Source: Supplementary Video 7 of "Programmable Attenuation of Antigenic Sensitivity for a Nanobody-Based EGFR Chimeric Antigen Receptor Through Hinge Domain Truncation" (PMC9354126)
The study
The authors build chimeric antigen receptors (CARs) that recognise human EGFR through a camelid single-domain antibody, vary the length of the CD8 hinge in the receptor, and test the engineered T cells against cells with different EGFR levels.

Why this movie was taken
It is one of a set of triple co-cultures, each with a different T cell preparation. Here primary human T cells carry sdAb021-45CD8h-BBz, the CAR with the full 45-amino-acid hinge. They are plated at low density in a 96-well plate with SKOV3 ovarian tumour cells and healthy-donor human dermal fibroblasts (HDF), both EGFR-positive; the paper describes a 1:1:1 ratio. Red: nuclear mKate2 in SKOV3. Green: GFP marker co-expressed with the CAR in T cells. HDF are unlabelled, seen only in the grey transmitted-light image. The paper does not explain the broad, diffuse green area in the background. Single panel, IncuCyte live imaging. Printed clock 0 to 6 days; the caption says every 2 h, but 38 frames over 6 days suggests about 4 h per frame. Scale bar 400 µm; field 1.75 × 1.29 mm.

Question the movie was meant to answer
What happens over time to the tumour cells, the fibroblasts and the CAR-T cells when all three are cultured together?

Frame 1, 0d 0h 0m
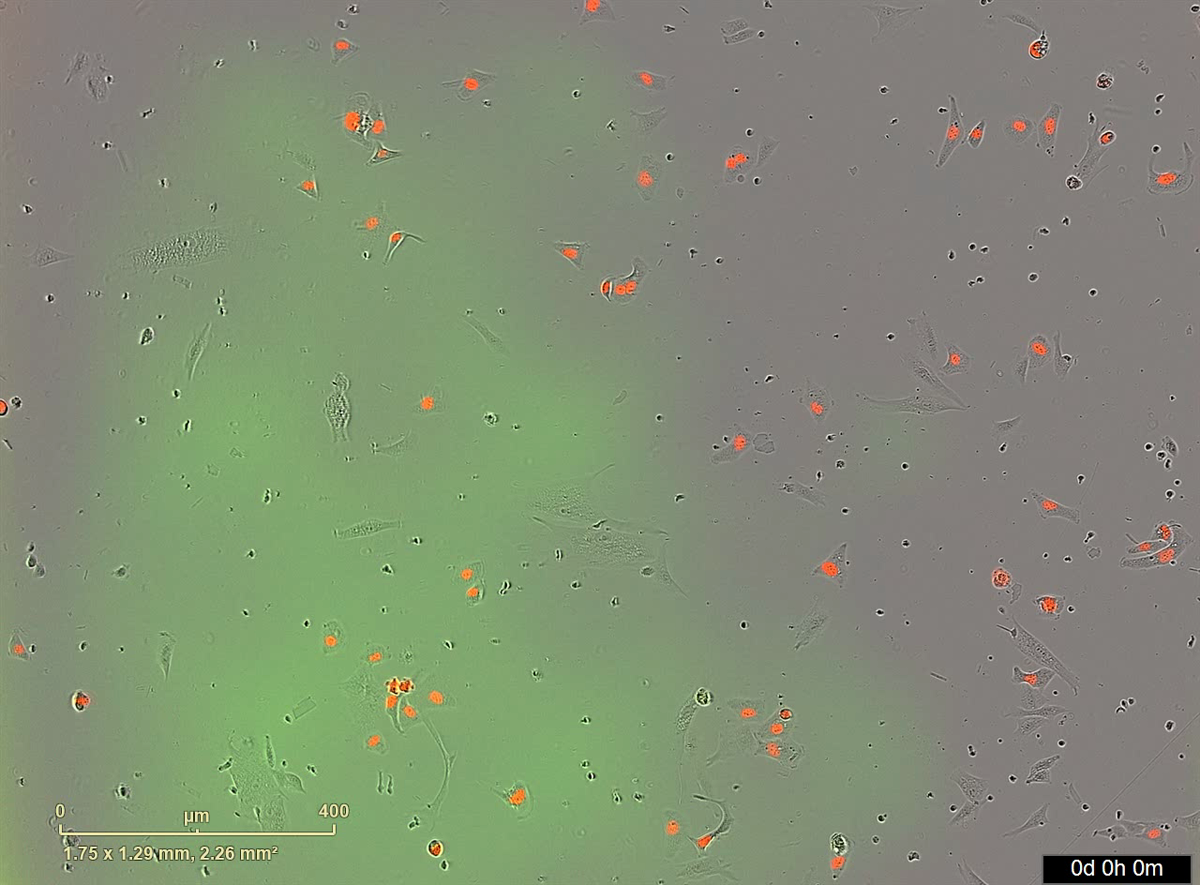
Three human cell types share this well, and two of them carry the antigen the third is built to attack. The CAR-T cells bind EGFR through a camelid single-domain antibody held off the membrane by the full 45-residue CD8 hinge. In CAR-T cells generally, engagement signals through 4-1BB and CD3ζ to drive perforin/granzyme killing, cytokine release and division. Because SKOV3 tumour cells and normal dermal fibroblasts both display EGFR, the culture asks whether this receptor kills tumour only or healthy cells too, and whether the T cells expand as they do so.

At time zero the culture is sparse and largely intact. Most SKOV3 cells, marked by nuclear mKate2, are attached and spread, singly or in small groups. A few are rounded, which could mean division, incomplete attachment or early damage; one frame cannot tell. Spread, often elongated cells without mKate2 are probably fibroblasts, some broad and granular. The small round cells, many lying alone between the targets, are probably T cells, though some may be debris. They have not formed the clusters typical of activated T cells, and few touch a target. No distinct GFP-bright cells stand out, and the diffuse green haze follows no cell outlines, so it cannot be read as CAR expression.

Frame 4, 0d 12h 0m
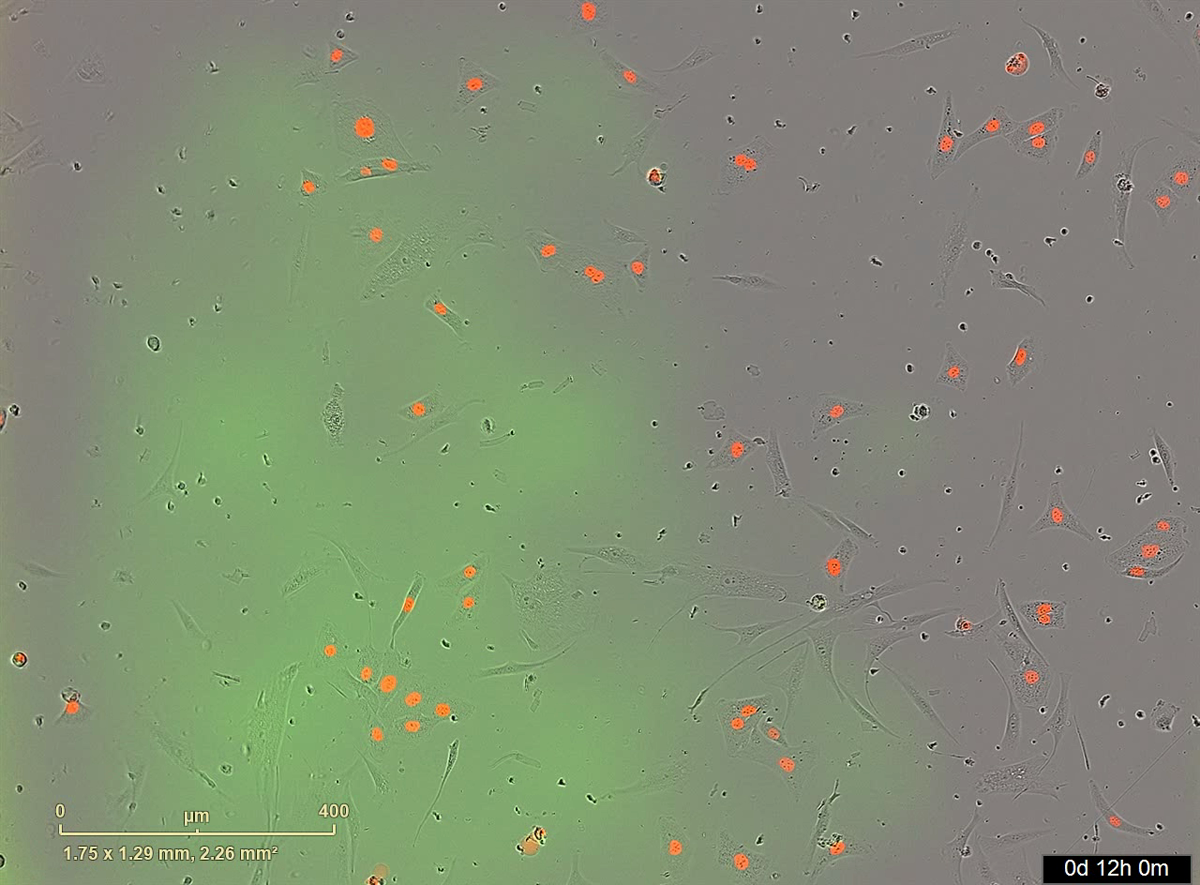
The targets are still settling in and growing, with no broad killing at 12 h. The probable fibroblasts have extended into long spindles and migrated, and several now overlap in the lower right part of the culture. Most SKOV3 cells have flattened, with smooth mKate2-positive nuclei. A rounded pair in the left-hand group had resolved into separate flat nuclei by 4 h, and near the upper right edge one nucleus became two between 8 and 12 h. Both probably reflect division, so some of the initial rounding was not damage.

A few SKOV3 cells have died, and one of them may be the first CAR-T kill. A small round cell, probably a T cell, lay close to a spread SKOV3 cell near the upper centre at 4 h and sat against its edge at 8 h; by 12 h that target had collapsed into a tight, bright-rimmed body. The other deaths have no such history. One cell near the lower edge rounded by 4 h with nothing touching it, then ballooned as its mKate2 filled the swelling, and some cells already round at the start swelled or shrank, so plating stress remains likely for these. The presumed T cells remain mostly single, without clusters or distinct GFP. With so few of them touching targets, encounter is probably limiting, and activation by EGFR takes further time.

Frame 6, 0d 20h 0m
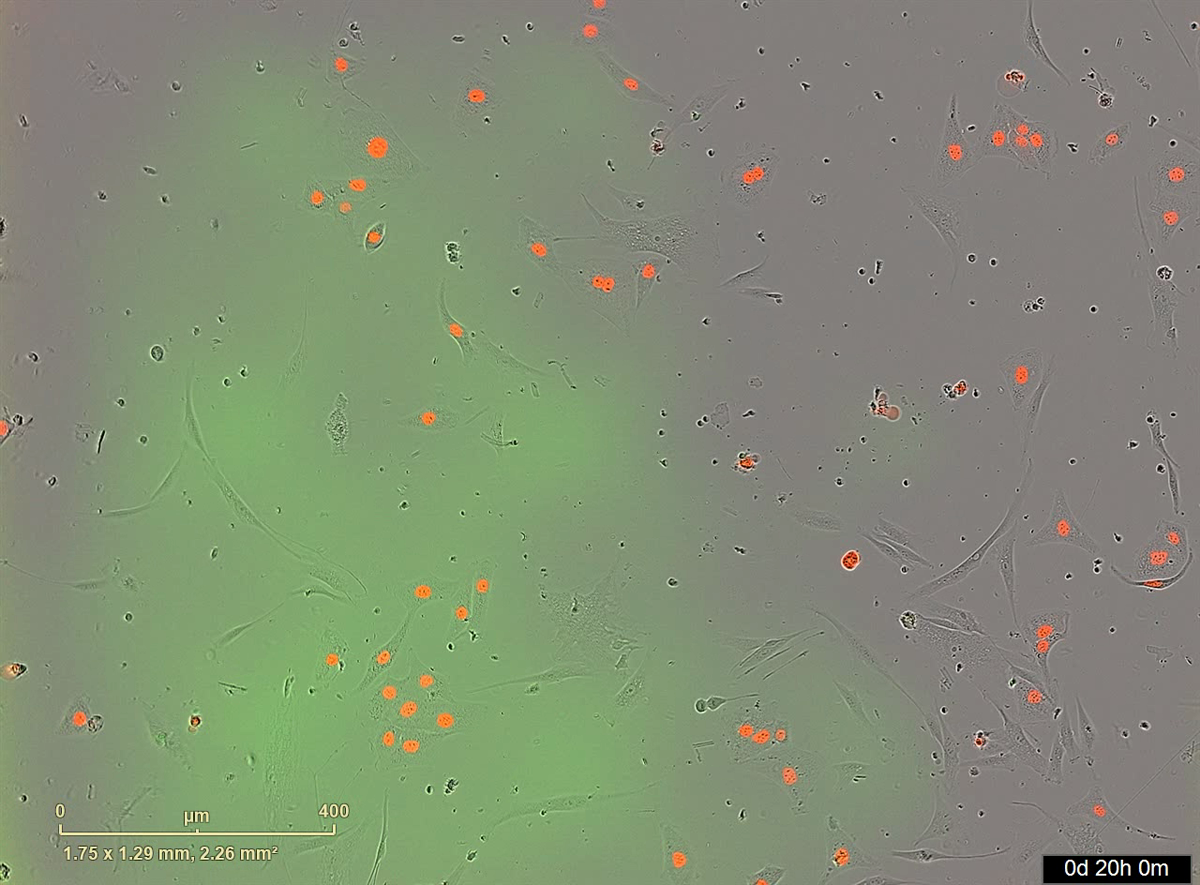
SKOV3 cells have begun dying in a local cluster, and CAR-T killing is now the likelier cause. Three neighbours right of centre were still attached at 16 h, but within four hours each had collapsed into a shrunken or blebbing body with condensed or fading mKate2. Small round cells, probably T cells, sit against at least two of the remnants. Plating stress explains this poorly, because these cells had already spread and survived for most of a day. In CAR-T killing generally, granzyme delivered at the contact activates caspases, and the target detaches and blebs within hours. A fourth cell nearby has only rounded, with compact mKate2, so it could be dying or entering mitosis.

Killing is still patchy: the lower-left tumour group remains flat and intact, as expected if encounter limits the attack. Fibroblasts keep migrating, and most remain spread. A few have narrowed or retracted, but motility could explain that. The presumed T cells show no large clusters, clear expansion or distinct GFP, so killing appears to be starting before any visible proliferation.

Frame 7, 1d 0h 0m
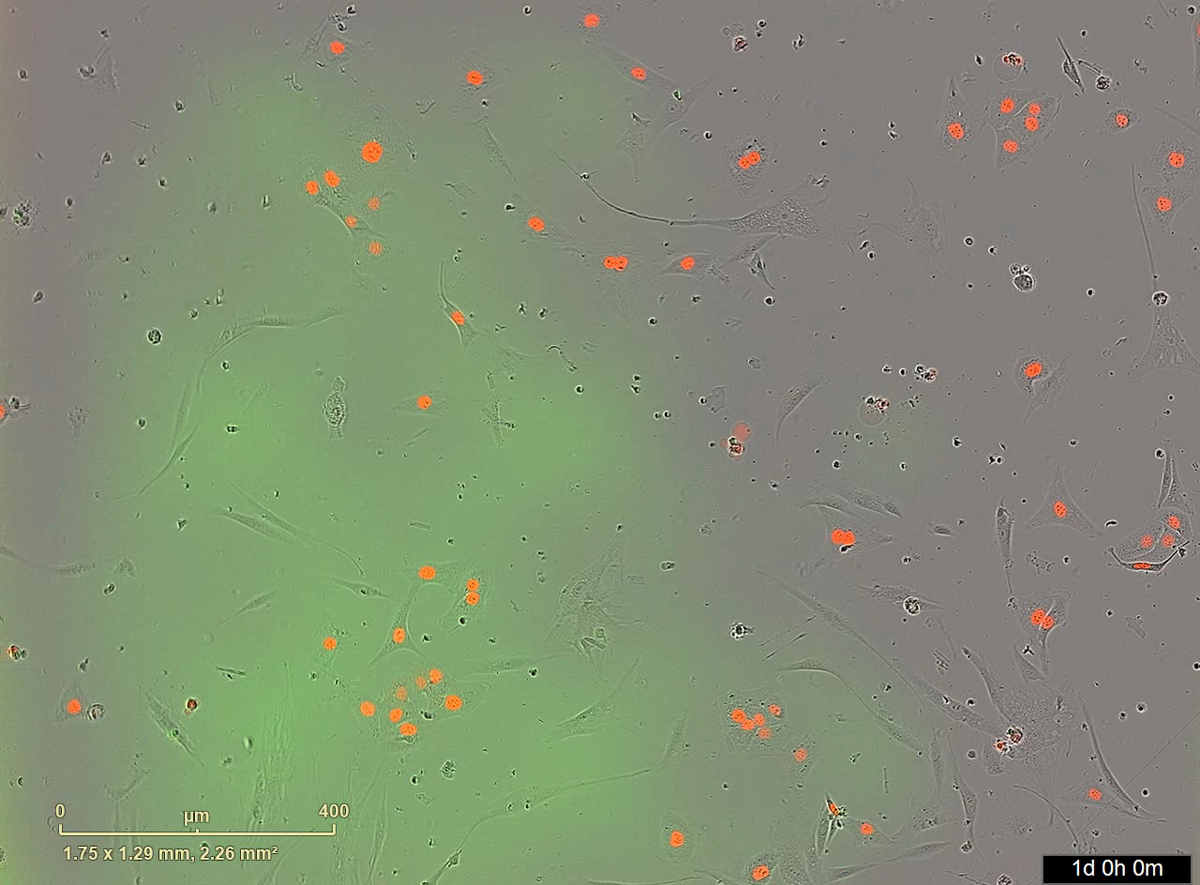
SKOV3 division and SKOV3 death are running side by side, and so far neither dominates. The rounded cell left open at 20 h was in mitosis: it has re-flattened with two adjacent nuclei. The upper-left and lower-left tumour groups, and the lower-centre group, also seem to have gained nuclei.

Meanwhile the three dying neighbours have passed beyond blebbing. One has ballooned, with mKate2 spread through the swollen blebs, and the other two have lost most of theirs, one leaving a pale ghost. This fits failure of nuclear and plasma membranes, probably secondary necrosis after apoptosis. Among the lower-right fibroblasts, a flat SKOV3 nucleus is gone and fragmented mKate2 lies nearby, probably a further death.

Most fibroblasts remain spread and mobile. One round, granular, mKate2-negative body with small round cells attached could be a fibroblast under attack, but its origin is unclear. The presumed T cells still show no clear expansion, so tumour growth can probably offset killing for now.

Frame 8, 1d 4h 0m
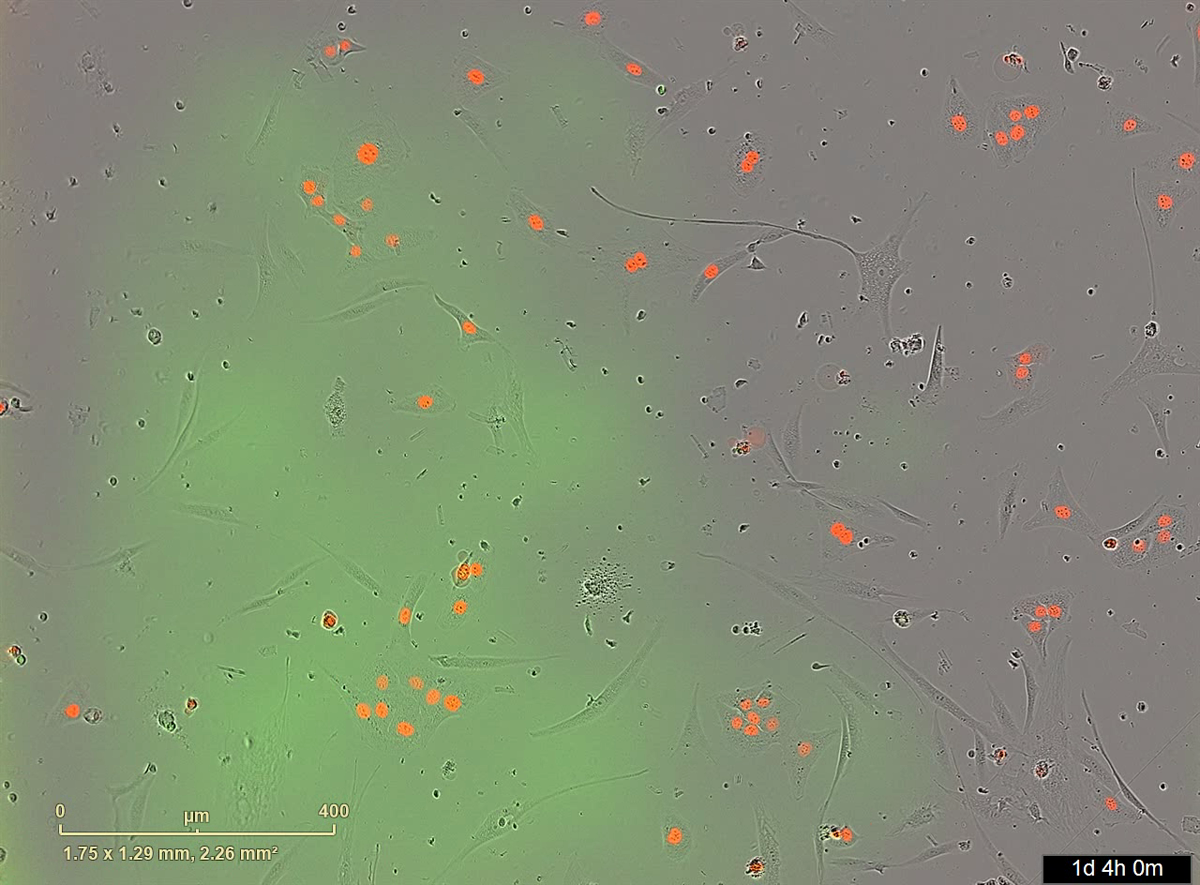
Killing now probably reaches the fibroblasts. A broad, spread, mKate2-negative cell between the two lower tumour groups has broken up within four hours into a patch of fine granules and small bodies, as expected from apoptotic fragmentation. Its shape suggests a fibroblast, and its EGFR makes CAR-T attack plausible: small bodies lay on it at 1d 0h, and elongated, probably motile T cells now lie beside the granules. Most fibroblasts remain spread and motile. One pulled its body about 160 µm along while trailing a long tail; a small cell now sits at its flank and a clump of round bodies at its lower process, so it may be engaged.

Near the top, a GFP-positive small cell, the first distinct CAR-T cell, touches the tip of a long SKOV3 cell. A small cell was already there at 1d 0h, when its GFP was barely detectable, so the contact has probably lasted hours while the target stays spread with a smooth nucleus.

SKOV3 turnover continues. The lobed nucleus near the right-hand fibroblasts has resolved into two, and an upper-left cell now has two small nuclei, both probably divisions. Against this, several SKOV3 cells around the lower-left group, at the lower edge and in the right-hand group have rounded with compact mKate2; some are probably dying, but mitosis remains possible. The presumed T cells show no clear expansion.

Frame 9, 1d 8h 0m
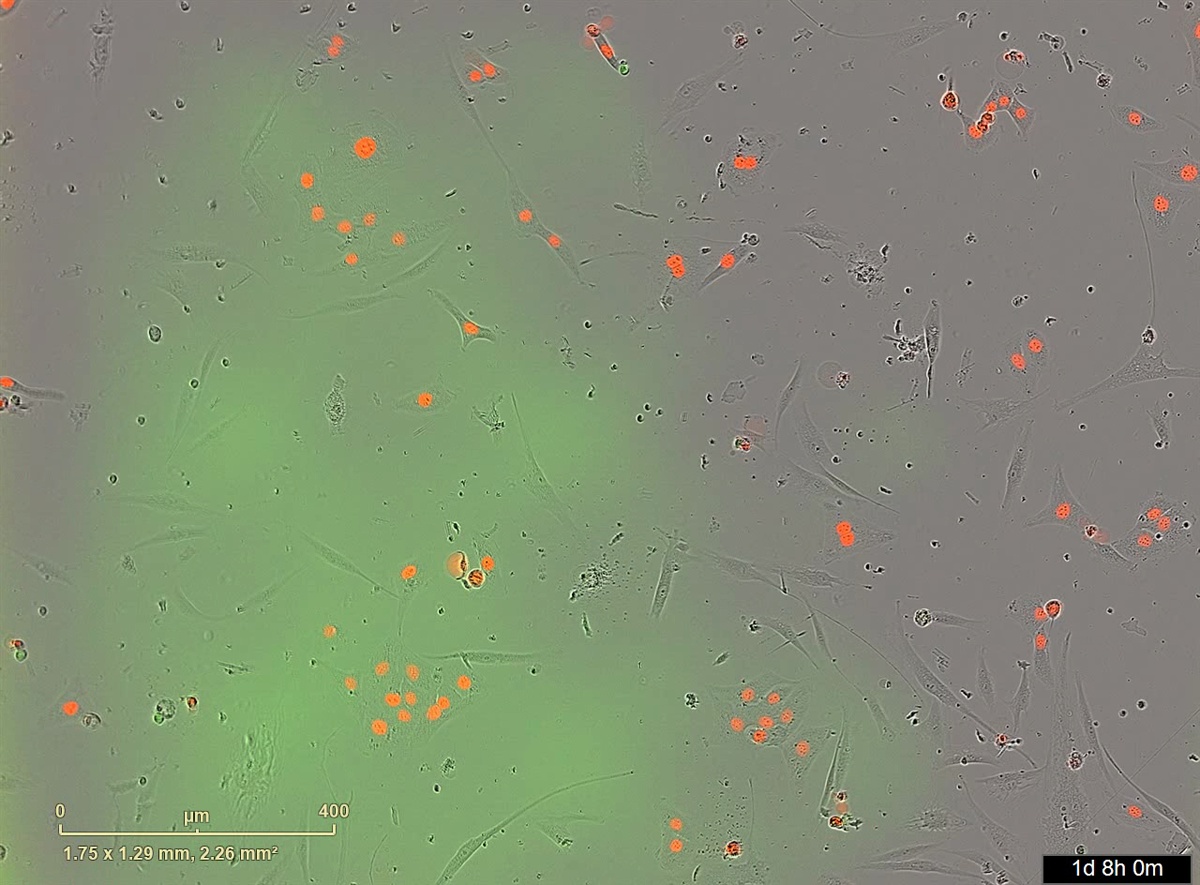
Fibroblast killing is now much better supported. The long-tailed cell right of the centre, intact at 1d 4h, has collapsed within four hours into a granular, blebbed body, and its trailing process has broken into beaded pieces. Apoptosis, with cytoskeletal collapse and fragmentation, is probable. EGFR-directed attack fits, because a small cell and a clump of round bodies were touching this fibroblast four hours earlier, although none of them showed GFP. Many fibroblasts remain spread.

At the top edge, the CAR-T cell resting on the tip of the SKOV3 cell has become larger and brighter in GFP, as expected when engagement activates a T cell, and the target has narrowed to a bright-edged rod. A neighbouring SKOV3 cell is already rounding and leaking mKate2. Another cell above the lower-left group has ballooned.

Elsewhere SKOV3 is still dividing. In the upper-right group one cell has rounded, and a pair of small rounded bodies sits between flat neighbours without leaking mKate2, so mitosis is at least as likely as injury. A lower-edge nucleus and an upper one have each become two, and the lower-left group has gained nuclei. Division therefore still offsets killing, without clear T cell expansion.

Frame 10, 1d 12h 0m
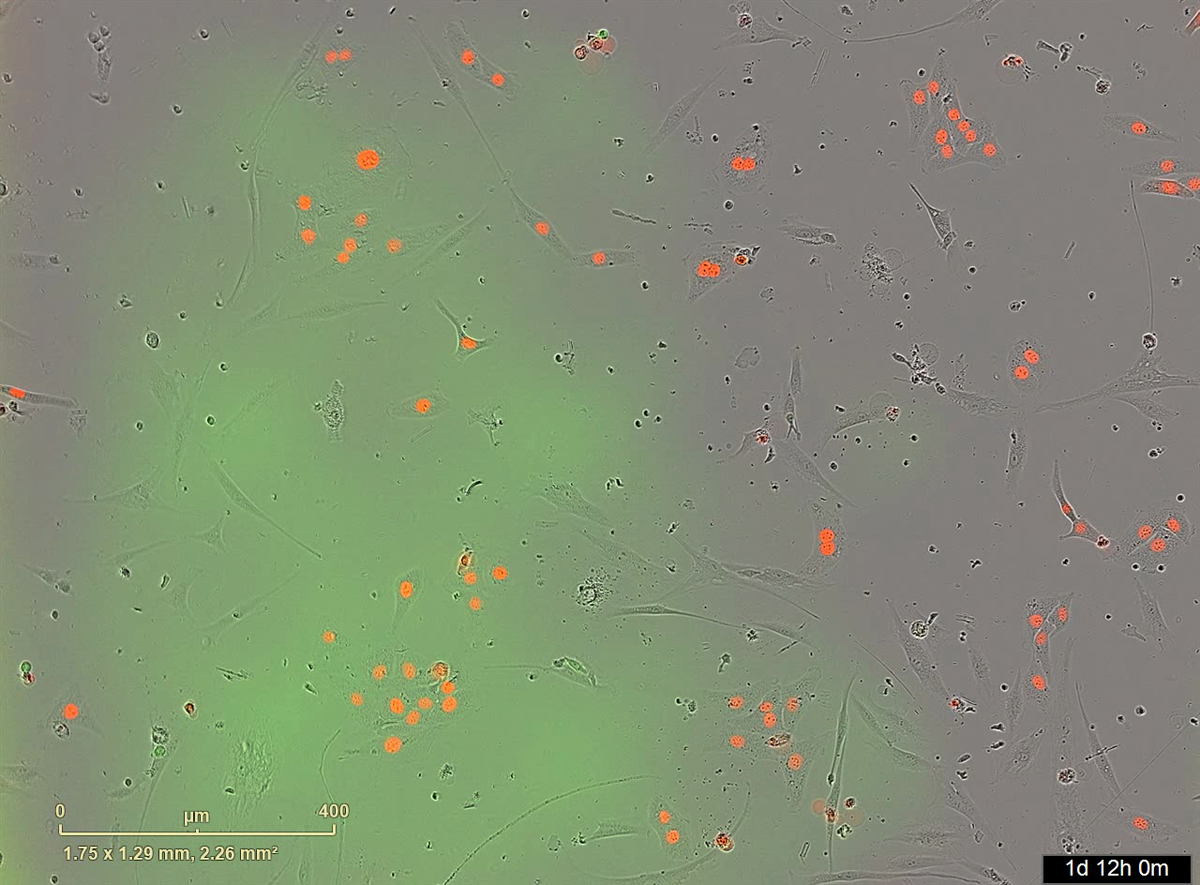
The SKOV3 cells are dividing faster than the killing removes them where T cells are scarce. The upper-right group is now flat and cohesive, with eight smooth nuclei where there were five at 1d 4h and no remnants inside it, so its rounded cells were mostly in mitosis. A rounded cell in the right-hand group also flattened as the group gained a nucleus, and a triangular SKOV3 cell nearby has become two.

Killing is clearest where contact came first. At the top edge, the SKOV3 cell touching the GFP-positive CAR-T cell has collapsed into shrunken bodies with leaking mKate2, and GFP remains against them; a small cell had been at its tip for roughly eight to twelve hours. Near the centre, a cell with small round cells at its tip has condensed, while its neighbour with paired nuclei stays spread. This fits lethal delivery at the contact, probably by perforin and granzyme, rather than general toxicity.

Many fibroblasts remain spread and mobile; one on the left has retracted, its fate unclear. CAR-T cells show no obvious expansion.

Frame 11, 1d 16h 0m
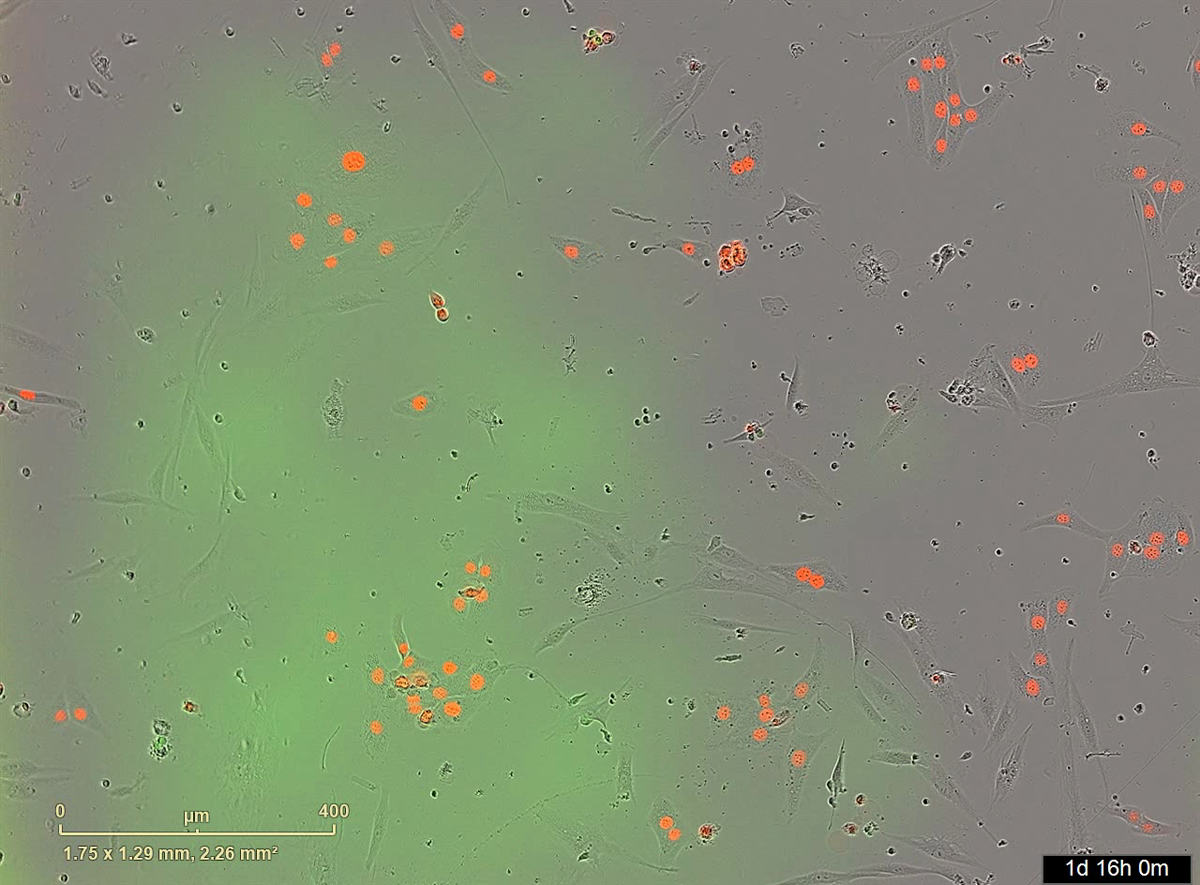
Killing has moved on to targets that survived the last interval, and it takes both EGFR-positive types. Near the centre, the spread SKOV3 cell with paired nuclei, beside the neighbour that had condensed, has itself collapsed into a lobed, strongly mKate2-positive body. This probably reflects CAR-T cells attacking one target after another, although material leaking from the first death cannot be excluded.

To its right, a spindle-shaped, mKate2-negative cell, probably a fibroblast, has shrunk into a blebbed body. A small oval cell sat at its tip four hours ago, so here a possible attacker does precede the collapse. A second probable fibroblast with similar contact has retracted but remains attached. GFP-positive small cells lie against SKOV3 remnants, supporting contact killing.

SKOV3 still divides where attackers are few: the isolated cell at lower left is now two. Several rounded cells in the lower-left tumour group could be dividing or dying. CAR-T cells still show no clear expansion.

